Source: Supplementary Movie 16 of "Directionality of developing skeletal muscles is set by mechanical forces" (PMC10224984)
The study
The authors film developing facial muscles and cartilage in living, anaesthetised zebrafish embryos, and disturb genes or tissues to ask what affects the shape and orientation of muscle cells.

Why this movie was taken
It is part of a set of tests of extracellular matrix genes. The embryo was injected with Cas9 and guide RNA against lamc1, which encodes a laminin subunit (label "lamc1 gRNA"). It is a single light-sheet view with no control alongside. Green should be muscle-lineage cells (tbx1-driven Cre switching on DsRed) and magenta fli:GFP, used to follow cartilage-forming cells; these false colours are inferred from the paper's related movies. The opening frame labels the palatoquadrate ("pq cartilage"). White arrows there point to the area of some green cells; their meaning is not explained. The muscle is probably the adductor mandibulae, but this is not labelled. The printed period is 43 to 56 h (hours after fertilisation). Frame interval and scale are not stated for this file.

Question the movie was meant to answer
How do muscle precursor cells behave, in shape, position and relation to the cartilage, when lamc1 is targeted?

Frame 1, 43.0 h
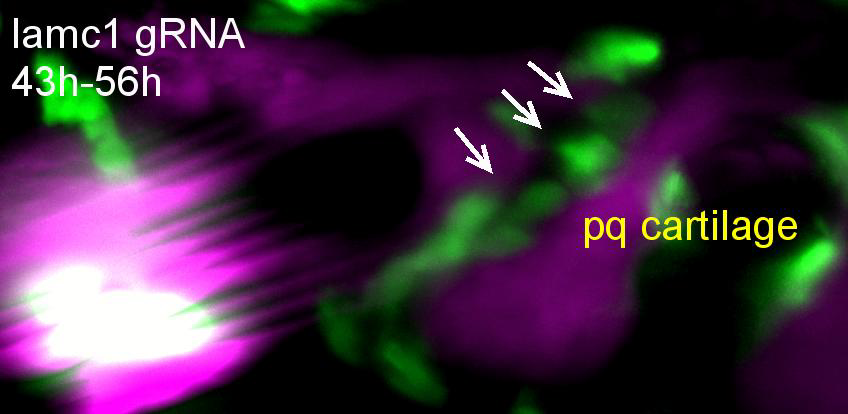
The first-arch muscle precursors, probably of the future adductor mandibulae, lie along the palatoquadrate (pq) while it is taking shape. The muscle cells come from tbx1-lineage head mesoderm, whereas the fli:GFP cartilage precursors come from neural crest; fli:GFP also marks vessel endothelium, and tbx1 lineage also reaches heart, cranial vessels, endoderm and some cartilage (PMC5962599), so a labelled cell is not muscle by label alone. Normally such precursors elongate, align on a shared axis, fuse into fibres and anchor to skeletal elements, so their orientation sets the direction of pull on the jaw.

lamc1 encodes laminin gamma1, a chain of most laminin trimers, which cells grip through integrins and dystroglycan. In zebrafish trunk muscle, laminin is needed for efficient elongation, orientation and capture of fibre ends (PMC2543113). The test is whether jaw precursors can do the same when this matrix is reduced. Injected embryos are usually mosaic, and the movie does not show how much laminin remains.

At 43 h the precursors form a loose, uneven row along one flank of the palatoquadrate. Those at one end are already elongated roughly parallel to it, while several near the arrows are shorter and rounder. In the study's control films short, clustered cells are present at 39-40 h and parallel, finger-like ones by about 43-44 h, so this mixture could be slight immaturity or an early laminin effect. The saturated patch cannot be read as muscle; a similar one appears in controls.

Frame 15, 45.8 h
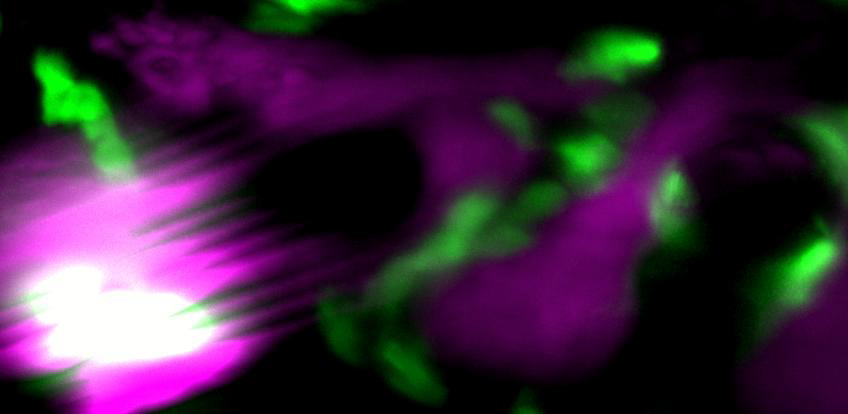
The muscle precursors have not yet had time to do anything: the opening image is simply held, identical apart from its labels, so this view is still the embryo at about 43 h and says nothing about arrest by laminin loss. It also means the time labels run ahead. If the printed 43-56 h covers the moving part, each later step is about 15 min of development rather than 12, and the labels overstate age by almost 3 h here, closing to nothing at the end.

With the labels gone, the arrangement is clearer. A small, weakly labelled precursor that an arrow partly hid is set apart from the row, its long axis lying across the palatoquadrate rather than along it. Another tbx1-lineage cell or small group, tapered at one end, sits against the opposite flank. Neighbouring cells therefore start without one shared orientation, and whether they later align is what will bear on laminin's role.

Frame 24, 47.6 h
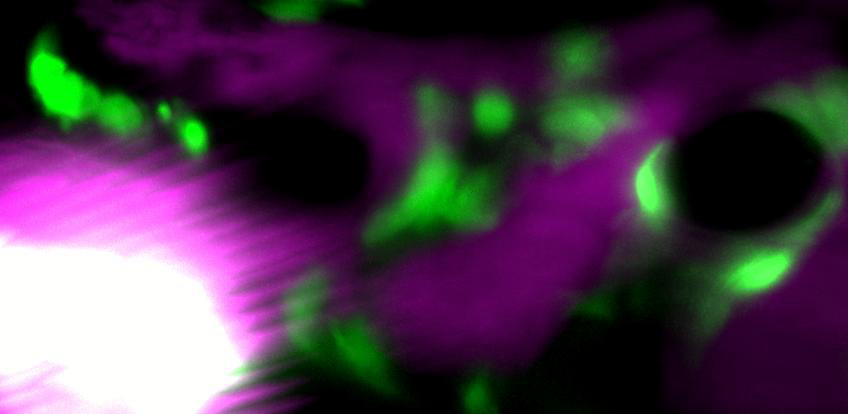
The muscle precursors stop forming a fairly continuous row and separate into compact groups. The elongated cells along the palatoquadrate keep their shape until about 47 h, then shorten into a broad, branched cluster, whose length falls from about two and a half times its width to little more than its width, and the lengthwise texture of the cells is lost. Its tapered end draws away from the pair beyond it. The small precursor set apart from the row lengthens, then probably is the same cell that now sits rounded and alone between this cluster and the group at the cartilage's narrow part. This suggests lost cell contacts or weaker grip on matrix, as reduced laminin might cause, but normal rearrangement or a shift in imaging depth, which the tissue drift makes plausible, could look similar.

Bright tbx1-lineage cells appear above the narrow part and vanish between time points, more like wandering cells, perhaps macrophages, than settled precursors. Others pass the dark space on the opposite side of the row.

The tbx1-lineage cell on the opposite flank of the cartilage now curves around a sharply outlined, unlabelled space, so it may be lining tissue rather than jaw muscle.

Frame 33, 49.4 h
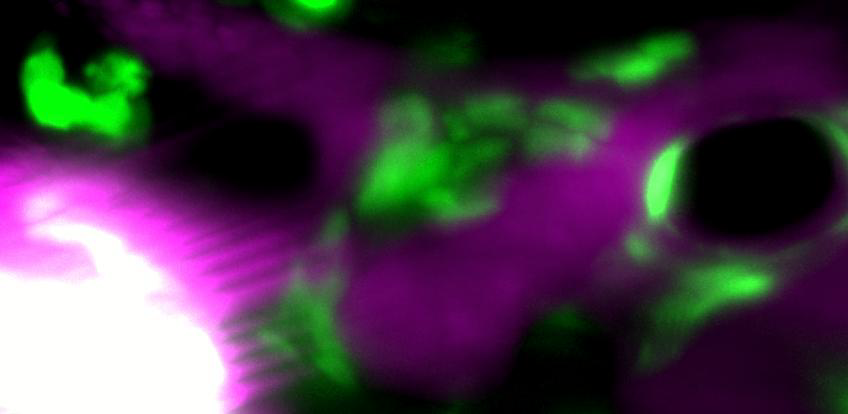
The muscle precursors rejoin into a nearly continuous band along the palatoquadrate. From about 48.2 h, labelled cells bridge the broad cluster and the group at the narrow part, forming an arc around an unlabelled gap that is partly filled by 49.4 h. At the other end, a small faint body above the neighbouring pair, either a third cell or a projection of one of them, draws out into a thin link that reaches the cluster's tapered end by about 48.8 h. The separation of the groups was therefore temporary, which weakens lasting loss of adhesion as its explanation; cells moving in depth could contribute to both changes.

Regained proximity is not yet a shared orientation: the large cluster cell lies obliquely, while those toward the narrow part look short and oval, packed side by side, and the band as a whole has almost no common lengthwise texture. They may be regrouping before elongation, or laminin loss may be hampering alignment.

Brighter cells outside the band round up, spread and relocate within a fraction of an hour, supporting the wandering-cell reading, perhaps macrophages.

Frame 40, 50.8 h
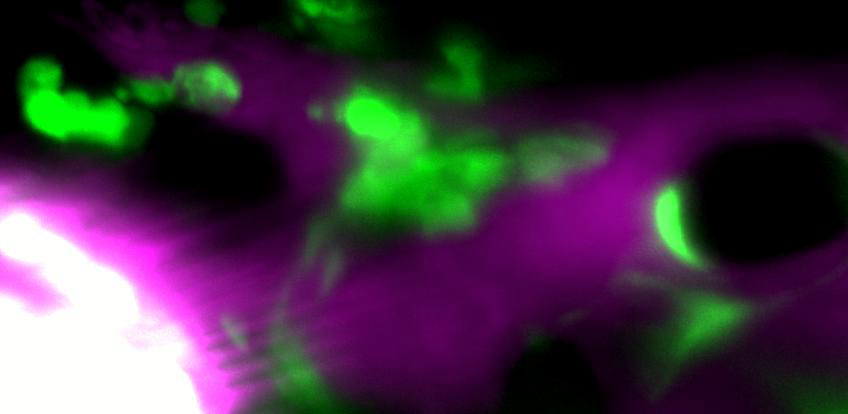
The muscle precursors pack more tightly while their two ends draw out. Between 49.4 and 50.4 h the gap in the arc fills, and separate cell outlines in the large cluster merge into a broad mass that still shows no common long axis. The short oval cells toward the narrow part of the palatoquadrate give way to a slimmer, tapered profile lying roughly along the cartilage. This could be early alignment or fusion, but a cytoplasmic label cannot show fusion, and cells leaving the imaged depth could look similar. At the other end, the link to the neighbouring pair thins into fine strands but persists, so these cells can still extend and keep contact. Whether the compact cluster reflects poor grip on laminin remains unresolved.

The bright, rounded additions are probably not muscle growth: one overlies the narrow-part group at 50.6 h and is gone by 50.8 h, when another, or the same cell, caps the cluster. Such speed again fits wandering cells, perhaps macrophages, crossing or touching the muscle.

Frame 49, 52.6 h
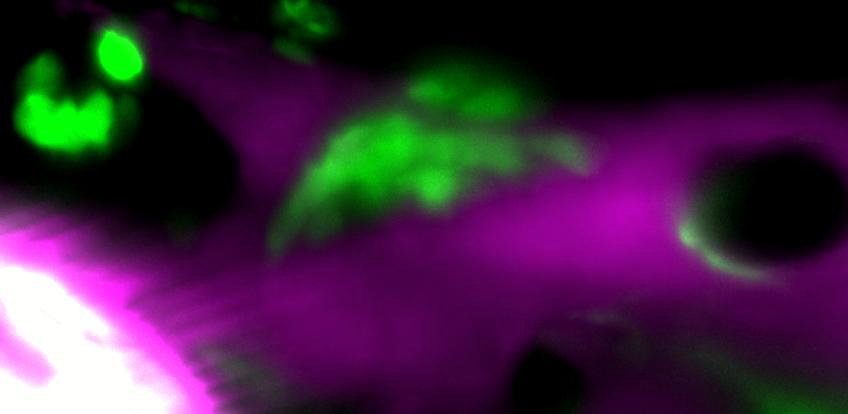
The muscle precursors gather into one coherent, spindle-like mass, the clearest shared orientation since the opening row broke up. Through 51.0-51.8 h the mass looks blocky partly because a very bright cell stays on its upper flank for about an hour; once that cell leaves, by 52.0 h, the mass is seen to be long and tapering, with inner streaks mostly along its length by 52.6 h. The narrow-part group is beaded into short ovals at 51.0-51.4 h, so its earlier slimming was not lasting, and it becomes a smoother taper only after that. Cells in this injected embryo can therefore still elongate and associate, though how much laminin remains is unknown. Fusion cannot be judged from this label.

The link to the neighbouring pair becomes a single thin strand, while two small bodies on it near the mass draw into the mass's own tip by 51.8 h. The strand then fades. It may have retracted, or failed to anchor in weakened matrix, but the pair and the cell beneath the unlabelled space also dim, so a change in imaged depth is a strong alternative.

The bright cell stayed long enough to touch or clear something, though its identity is unproven. The tbx1-lineage group beside the mass persists and becomes an oval roughly parallel to it, so it could be another precursor. Beneath them the palatoquadrate is brightening in fli:GFP and lying flatter, so muscle and cartilage change shape together.

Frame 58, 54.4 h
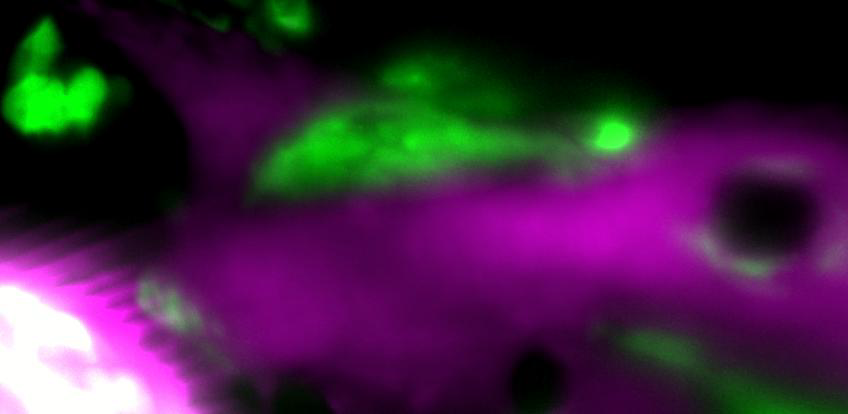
The muscle precursors settle into one smooth spindle lying nearly parallel to the palatoquadrate. This looks like packing and smoothing more than growth, since the mass lengthens by less than a tenth. Its long axis turns by roughly ten degrees, but the palatoquadrate and neighbouring tissue turn the same way, so much of the swing is shared rather than muscle cells rotating against the cartilage. What belongs to the muscle is the order inside it: the bulges along the cartilage-facing edge flatten and lengthwise streaks strengthen. Until 53.8 h a constriction still separates the main body from the smaller group beyond it, and by 54.2 h the two form a continuous taper. Precursors in this injected embryo can therefore align. That weakens the idea that poor matrix grip blocks alignment, although residual laminin is unknown and fusion or end anchorage cannot be seen.

The neighbouring tbx1-lineage group grows fainter and patchier, while an elongated one across the cartilage sharpens. Some change in imaged depth may contribute, as it may to the narrowing of the unlabelled, tbx1-lined space.

The compact bright cell at the spindle's tip appears only after 54.2 h, so it is probably a wanderer rather than muscle. Another rounds up, stretches and fades near the saturated patch.

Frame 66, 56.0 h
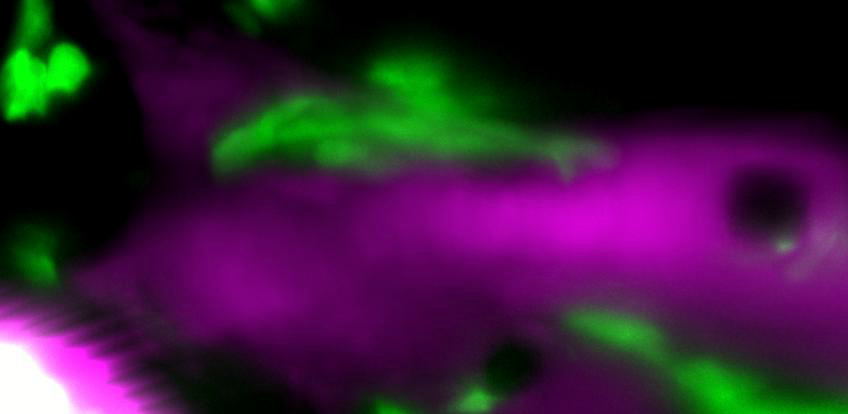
The muscle precursors now lengthen as well as align. Between 54.6 and 55.0 h a dark cleft partly divides the spindle into two lobes, but from 55.2 h these become one band, about a tenth longer than at 54.4 h once the bright cell at its tip is left out, with distinct lengthwise strands. The strands probably represent elongating cells or early fibres, though fusion remains unseen; sarcomeric myosin in the normal adductor mandibulae starts at about 53 h (PMC2270811), so fibre formation would be due. At the palatoquadrate's brighter end the band finishes in a small fork that persists from 55.4 h, perhaps separate cell tips probing for attachment; overlap in projection does not prove anchorage.

The neighbouring tbx1-lineage group becomes compact and meets the band obliquely, so alignment is not uniform. The elongated cells across the cartilage brighten into an end-to-end chain, while the unlabelled space keeps shrinking; depth change may contribute to both.

By 56 h, lamc1 targeting has not prevented elongation or alignment here. The band resembles the tapered muscle of the study's control by 48-52 h, so a delay is possible, but a single mosaic embryo with unmeasured laminin cannot establish it, nor show that laminin is dispensable.

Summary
Jaw muscle forms as tbx1-lineage precursors elongate, align and normally anchor to skeletal elements built by neural-crest cells. Laminins, most of which contain the lamc1 product, help cells grip basement membrane. The opening image is held until the 45.8 h label, so development starts there at about 43 h and later labels run ahead by a shrinking amount (47.6 h is nearer 45.3 h, 50.8 h nearer 49.3 h, 52.6 h nearer 51.5 h). At first precursors form an uneven row along the palatoquadrate, some elongated and some short. Around the 47.6 h label the row breaks into compact groups, but by 49.4 h cells bridge them again. They pack into a broad mass without a common axis by 50.8 h, which becomes a tapered spindle by 52.6 h and lies nearly parallel to the cartilage by 54.4 h. By 56 h it is a band about a tenth longer, stranded and ending in a small fork. Meanwhile the palatoquadrate becomes a straighter, flatter-lying bar with stronger fli:GFP. Fusion and anchorage cannot be seen, and shifts in imaged depth probably contribute to some changes.

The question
The movie answers partly. In this lamc1-targeted embryo, precursors change from a mixed row (43.0 h) to compact groups (47.6 h label) and an unaligned mass (50.8 h), then a spindle (52.6 h) and a lengthwise band (56.0 h). They stay beside the palatoquadrate and finish nearly parallel to it, although the neighbouring tbx1-lineage group meets the band obliquely. Targeting therefore did not prevent elongation or alignment here. The study's two control films with these markers show short clustered cells at 39-40 h, parallel fingers by 43-44 h and, in the longer film, a tapered spindle by 48-50 h; neither shows already elongated cells shortening into an unaligned mass. The disordered phase here, roughly 45-50 h in corrected time, therefore hints at a delay or temporary loss of order, as delayed fibre elongation is known in trunk muscle of laminin mutants (PMC4852425). Staging, viewing depth, a bright cell lying on the mass and a general delay could also explain it. Mosaicism matters especially: in laminin-deficient trunks, wild-type cells anchor normally (PMC2543113), so unedited cells could rescue themselves. Remaining laminin is unknown, so this does not show that laminin is dispensable.

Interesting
First, muscle alignment coincides with straightening and fli:GFP brightening of the palatoquadrate (about 49-56 h). Both turn by some 40 degrees in the same sense, and surrounding tissue also turns, so part is probably passive head-wide movement. Cartilage shape or tension might still order the precursors. The coincidence is clear, its cause unknown. Cell tracking in cartilage coordinates, then local cartilage ablation, would separate these.

Second, a sharply bounded, unlabelled space near the palatoquadrate, bordered by tbx1-lineage cells at 47.6-50.8 h, is much smaller by 56.0 h. It could be a closing pharyngeal cavity or a vessel lumen. tbx1 lineage includes both endoderm and cranial vessels (PMC5962599), and the crescent-shaped lining cell overlaps strong fli:GFP that may be its own or the adjoining cartilage's, so neither is favoured. Confidence is low because depth changes. Full image stacks with endodermal and vascular markers would help.

Third, brightly labelled cells round up, relocate and touch or overlie the muscle, one for about an hour (50.8-51.8 h). They may be macrophages carrying the lineage label or engulfed debris, possibly responding to cell death or imaging damage. Bright, shape-changing tbx1-lineage cells also occur in the control films, so they need not reflect laminin loss. Motility is moderately certain, identity is not. An mpeg1 reporter and a cell-death stain would test this.

